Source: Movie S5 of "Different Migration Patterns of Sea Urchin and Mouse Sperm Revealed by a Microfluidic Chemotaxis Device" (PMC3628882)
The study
The authors use a microfluidic device with three parallel channels in an agarose gel to film how sea urchin (Arbacia punctulata) and mouse sperm swim when a candidate guidance chemical diffuses across the center channel from one side channel (source) to the other (sink).

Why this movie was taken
It views a dense population of sea urchin sperm (120 million per ml, in artificial sea water at room temperature) in the center channel, rather than single tracked cells. Resact, a peptide from the egg jelly coat, was pumped at 250 nM through the source channel and plain medium through the sink. Resact first diffused from right to left; later in the movie the two tubes were switched so that it diffused from left to right. The time of the switch is not given. Single brightfield view, no fluorescent marker; 400 µm × 200 µm. Played at 10 fps, 5 times faster than real time (about 0.5 s per frame, about 170 s in all, calculated). No printed clock.

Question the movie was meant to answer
How, if at all, do the movement and distribution of the sperm across the channel relate to the direction of the resact gradient?

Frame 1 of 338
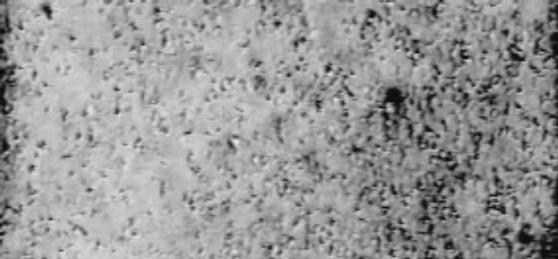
The sperm are already unevenly spread across the channel: heads are crowded in the half nearest the initial resact source and thin out toward the sink wall. That matches accumulation up a resact gradient, but one still frame cannot show swimming, and uneven loading or flow could leave the same pattern.

Each dark speck is mostly a sperm head seen in brightfield, and the flagella that propel the cells are not resolved here. Agarose walls let resact diffuse through while limiting flow, so the cells should sense a gradient rather than be carried by a stream. In other work on Arbacia, resact from the egg jelly binds a guanylyl cyclase on the flagellum. The resulting cGMP opens potassium channels, and the brief hyperpolarization leads to calcium entry that makes the flagellar beat more asymmetric. Near surfaces these sperm swim in circles, and timed calcium bursts bend the circles into loops that drift up the gradient.

The larger dark clumps are probably aggregated sperm or debris. Swapping source and sink is the key test: if resact guides the cells, the crowd should dissolve and rebuild near the opposite wall, whereas a loading bias should not follow the swap.

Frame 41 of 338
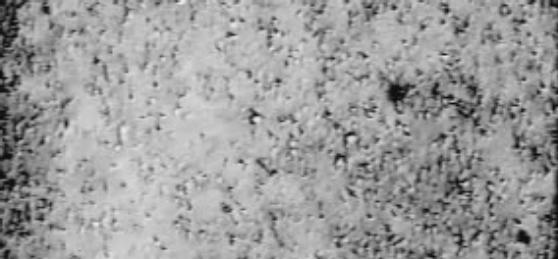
The sperm are beginning to redistribute: over about 20 s a second crowd builds against the wall that was the initial sink, while the crowd near the original source thins and becomes patchy. The new band is clear by the end of the interval, having strengthened mainly in its second half. Cells between the two crowds stay sparse, so this looks like capture near a wall rather than one group marching across, although cells this fast could cross the gap in a couple of seconds and leave it looking empty.

The heads rearrange almost completely from one half-second to the next, as expected of swimming cells. The two large clumps keep exactly the same place, so they are probably stuck to a surface or lie in the light path and say nothing about flow.

If the tubes have already been swapped, resact would rise first beside the new source, and nearby sperm could drift up that steep local gradient while those across the channel lose their cue. That is my guess, as the swap time is unknown. If the swap has not happened, this buildup runs against simple attraction to the stated source and may reflect wall trapping.

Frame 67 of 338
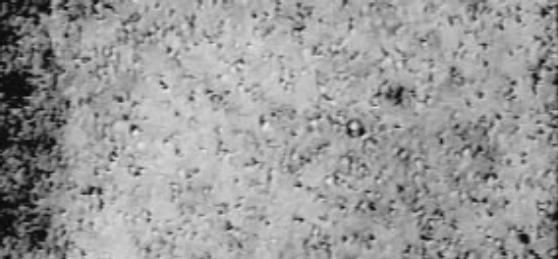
The sperm keep shifting to the initial sink wall. Over about 13 s, the loose fringe there becomes a nearly continuous packed band roughly 40 µm deep, with a fairly sharp inner edge from about midway through the interval. Meanwhile the crowd across the channel thins to scattered heads and a faint residual patch. Gain on one side with loss on the other fits net migration, though cells could also enter from outside the field or another depth.

The opposite wall gains no comparable band, which weakens my wall-trapping idea: simple trapping should act at both walls. A one-sided cue such as a resact gradient fits better, but the crowd is building away from the stated source. Either the tubes have already been exchanged, or the view is mirrored relative to the description; nothing in these frames decides.

In the same study's sparse recording without resact, sperm swim at about 260 µm/s, fast enough to cross this channel within seconds, so the slower buildup probably reflects looping drift, or a gradient still forming through the agarose. Circles in that recording are roughly 60-110 µm across, wider than this band, so cells here are probably turning more tightly or meeting the wall repeatedly; individual paths cannot be followed.

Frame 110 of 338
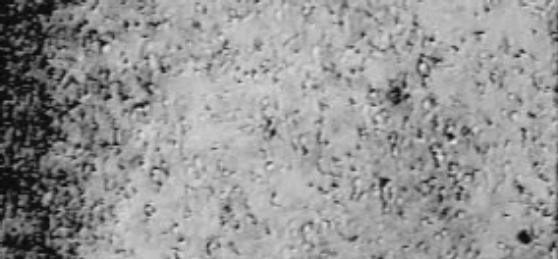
The sperm stay gathered at the initial sink wall, and over about 21 s their crowd thickens and spreads inward. The packed part deepens from about 40 to about 50 µm, fluctuating along the wall. From about midway through the interval, a looser fringe fills in beyond it, reaching about 100 µm from the wall in places and softening the sharp inner edge seen before.

Recruitment is continuing but more slowly: the crowd gains at roughly a third of its earlier rate. As the core fills, arriving cells may circle farther out. Alternatively, resact near this wall may now be high and relatively flat, so cells no longer get clear timing cues and wander outward. Either would fit a source on this side, but the swap time and true orientation are unknown, so this accumulation alone does not establish attraction.

Across the channel, the strip beside the far wall keeps losing cells, while the residual patch farther in clears only slightly. The far wall still gains no band. Cells left in the patch may be stuck, weakly responsive or beyond a detectable gradient.

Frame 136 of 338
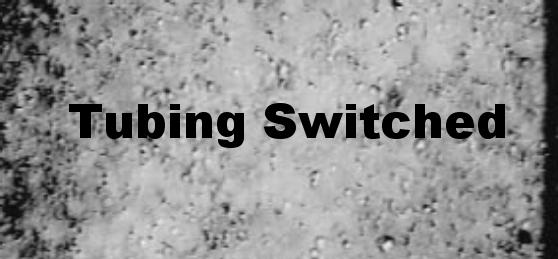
The sperm hold their crowd at the initial sink wall for most of this interval, then the crowd is abruptly sparser just after the movie announces that the tubing has been switched. Until then the packed layer only breaks up and reforms along the wall, while the residual patch across the channel persists. The loss falls within a single half-second step, together with a jump of about 10 µm in the far wall's edge and a softer focus. The recording was therefore probably cut while the tubes were changed and the gel nudged, hiding an unknown stretch of time.

Across that cut the residual patch disperses and heads become more numerous beside the original source wall, so some redistribution may already have happened unseen. The step itself cannot be read as a swimming response.

If the label marks the exchange, the earlier buildup preceded it and ran toward the stated sink. Simple attraction to the stated source does not explain that. Repulsion, one-sided trapping, slow flow, or a view mirrored relative to the description remain possible. Resact is known to attract these sperm in other work, so I would doubt the orientation before accepting repulsion. Where the cells gather next is the test.

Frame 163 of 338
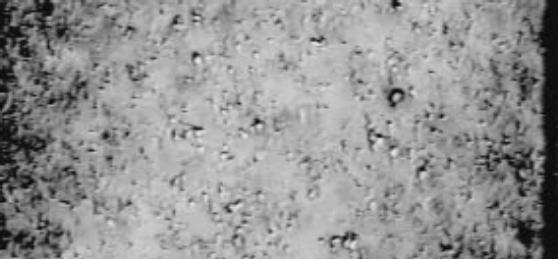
The sperm are starting to gather again beside the original source wall, while the crowd at the initial sink wall persists. Over about 13 s, a loose, patchy band grows along the original source wall, most clearly in the second half, as the opposite crowd breaks up and re-forms but stays denser. Cells between them remain scattered, so the origin of the new arrivals is unclear.

After an exchange, the old resact gradient should fade as the reverse one builds through the agarose, probably leaving a period with weak or mixed cues. Cells could then disperse before committing to one side.

As stated, the new source borders the older crowd, so this early gain again runs toward the sink. A mirrored view would reconcile both phases with attraction, but random spreading or wall capture could also produce a gain this modest. Mid-channel cells smear briefly along the channel, suggesting some lengthwise flow, which alone would not carry them between walls.

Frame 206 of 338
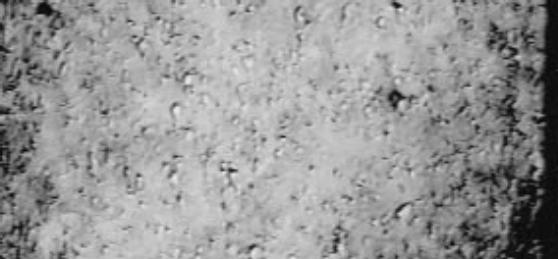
The sperm are now shifting their balance toward the original source wall: over about 21 s the crowd at the initial sink wall loosens into patches, while the opposite band thickens and reaches farther into the channel. The sides look comparable around midway, and by the end the original source side is the denser, especially along its lower stretch, where heads pack against the wall. The losing crowd briefly re-forms near the end before thinning again, so the exchange is gradual and uneven.

Random spreading should only even out the two sides, so this reversal weakens that reading. One-sided trapping also fits poorly, since both walls have now gained and lost cells. The sperm are probably following a gradient that slowly re-forms through the agarose, each looping cell drifting a little per turn.

The gain still runs toward the sink as stated, so a mirrored view with attraction and a true orientation with repulsion remain indistinguishable here; known resact attraction favours the former.

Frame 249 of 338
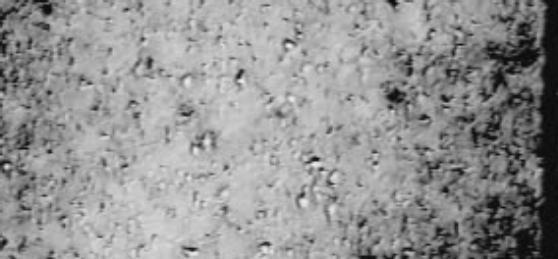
The sperm have now committed more firmly to the original source wall, carrying on past an even split between the two sides. Over about 21 s the opposite crowd rallies briefly, then loosens to a thin fringe. Near the original source wall, heads first pack along its middle stretch, then fill inward until a patchy layer reaches roughly 100 µm into the channel. Dense clusters keep forming and dissolving within it, so this is probably a changing population of circling cells rather than a stuck mass.

A packed core followed by a broader fringe repeats, on the opposite side, what happened before the announced switch. That favours a reversible response to the resact gradient over any fixed property of one wall. The fringe may be cells circling farther out as the core fills, or losing clear timing cues where resact is high.

A thin residue remains across the channel, perhaps weak responders. The stated orientation still conflicts with attraction, and unseen cross-flow is not excluded.

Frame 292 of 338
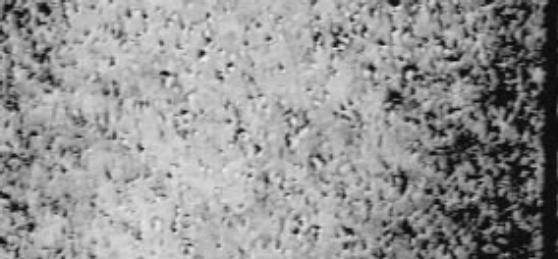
The sperm keep concentrating along the original source wall, and over about 21 s their patchy layer becomes a denser, nearly continuous one. It is now roughly 80 µm deep with a looser fringe beyond. Some of this gain is optical: about a third of the way through, heads blur and then abruptly sharpen across the whole channel, probably from refocusing, so I would not read the darker mid-channel as new arrivals, and the layer's broader look may partly come from this too. After that, with contrast steadier, the crowd still fills in, including along the upper stretch of the wall, where it had lagged.

The clusters keep changing shape while the layer persists, as expected if circling cells are retained by repeated small corrections toward the wall. The gain after the refocus is no slower than in the previous interval, so net migration seems to be continuing and the re-formed resact gradient is probably still effective.

A sparse crowd remains at the opposite wall and does not clear further, so some cells seem not to follow, perhaps weak responders or cells held at the surface. Nothing here resolves the conflict over stated orientation.

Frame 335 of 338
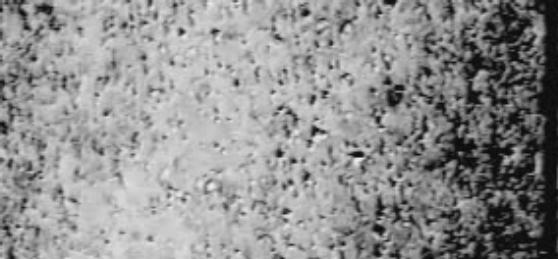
The sperm are approaching a steady distribution: over about 21 s they stay concentrated along the original source wall and their crowd gains only slightly, at roughly a third of its recent rate. Their layer is still roughly 80 µm deep; its packed part briefly tightens along the upper wall, then loosens again, while clusters keep re-forming. Such turnover suggests living cells held in place dynamically, with drift toward the wall nearly balanced by circling and random turning that spread them back out. The sparse fringe at the opposite wall persists but thins a little more.

By the calculated timing, about 100 s of recording have passed since the announced switch, plus whatever the cut there left out. With the reported diffusion coefficient of resact, about 239 µm²/s (PMC7093112), a gradient would need around a minute or more to re-form over this distance, so gradient and cells are probably both nearing steady state.

Overall, the crowd reversed after the switch, supporting a response tied to gradient direction. Attraction fits known resact biology, but only if the stated orientation is mirrored; without a no-resact control at this density, flow remains possible.

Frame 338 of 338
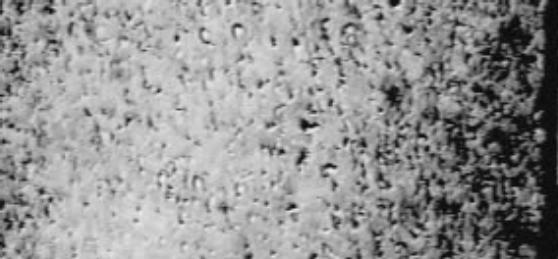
The sperm hold the same distribution over these last 1.5 s or so: the dense layer stays along the original source wall, the middle stays sparse and a thin fringe remains opposite. That interval is too short for looping drift to change the crowd, so it neither strengthens nor weakens the near-plateau.

Within the layer, the pattern of heads is largely remade from one half-second to the next. The crowd therefore looks like motile cells continually circling and exchanging places, with resact-timed turns probably biasing each loop toward the wall. The large dark clump at its inner edge has not moved at all during the movie, even when the wall's edge jumped, so it is stuck or in the light path and tells nothing about cross-flow.

The movie ends with the crowd reversed relative to before the announced switch, which supports a response to the gradient's direction. Whether that is attraction still depends on the true orientation: known resact biology favours it, but the stated directions do not match.

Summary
Sperm in other work steer by reading resact over time: each circle through a gradient varies receptor binding, and timed calcium bursts bend the flagellar beat so the circle drifts. Here only the population outcome is visible.

At 0 s the cells crowd broadly in the half nearest the stated initial source. By about 20-33 s that crowd thins and a packed band about 40 µm deep forms at the opposite wall. By about 55 s the band is about 50 µm deep with a looser fringe reaching about 100 µm. At about 67 s a label announces the tubing switch, and one half-second later the band is suddenly sparser and the far wall's edge jumps: probably a cut hiding unknown time, across which cells also become more numerous beside the original source wall. By about 81 s the gathering there is growing steadily. The sides are comparable at roughly 87-96 s, and the balance then tips. By about 146 s a layer roughly 80 µm deep has formed, and it gains only slowly to the end at about 169 s. Its clusters keep re-forming, so retention is probably dynamic. Sparse cells remain elsewhere throughout.

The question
The movie answers it partly. The sperm distribution reverses after the announced switch: the crowd lies at the initial sink wall in frame 110, is divided in frame 163, and is at the opposite wall in frames 292 and 338. This supports a response to gradient direction. It does not establish the sign, because both gatherings run toward the sink as stated. Known resact attraction makes a mirrored view or mislabelled direction likelier than repulsion. Frame 1 complicates this: the crowd had already changed sides once before the label, with no switch announced. The study's sparse recording without resact shows no significant drift across the channel and no crowding at a wall, but at far lower density and for under 20 s. Individual paths are unresolved here, so flow or disturbance remains possible.

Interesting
First, redistribution takes tens of seconds, although sperm in the study's sparse recordings swim at roughly 240-260 µm/s and could cross in about 2 s. Gradient re-formation or looping drift may limit it. The dense crowd may also bind enough resact to reshape the gradient. The slowness is clear, the cause a guess. Image a fluorescent tracer of similar size, and repeat at lower sperm density.

Second, the later gathering is slower: the first band gains most of its cells in about 35 s, whereas the second needs more than 70 s of recording. Old resact may have to wash out of the gel first, or prior exposure may have desensitized cells. The later layer also looks broader (frames 292, 338 against frame 110), but mainly after a refocus at about 132 s, so I would not read that as biology. Confidence is moderate for the slower pace, low for its cause. Compare fresh and pre-exposed sperm under matched, repeated reversals at fixed focus.

Third, some sperm stay outside the main crowd in both phases. They could be weak responders, stuck cells, or responders scattered by random turning. Their presence is clear, but whether they are the same cells is unknown. Track sparsely labelled sperm through a switch while recording flagellar calcium.

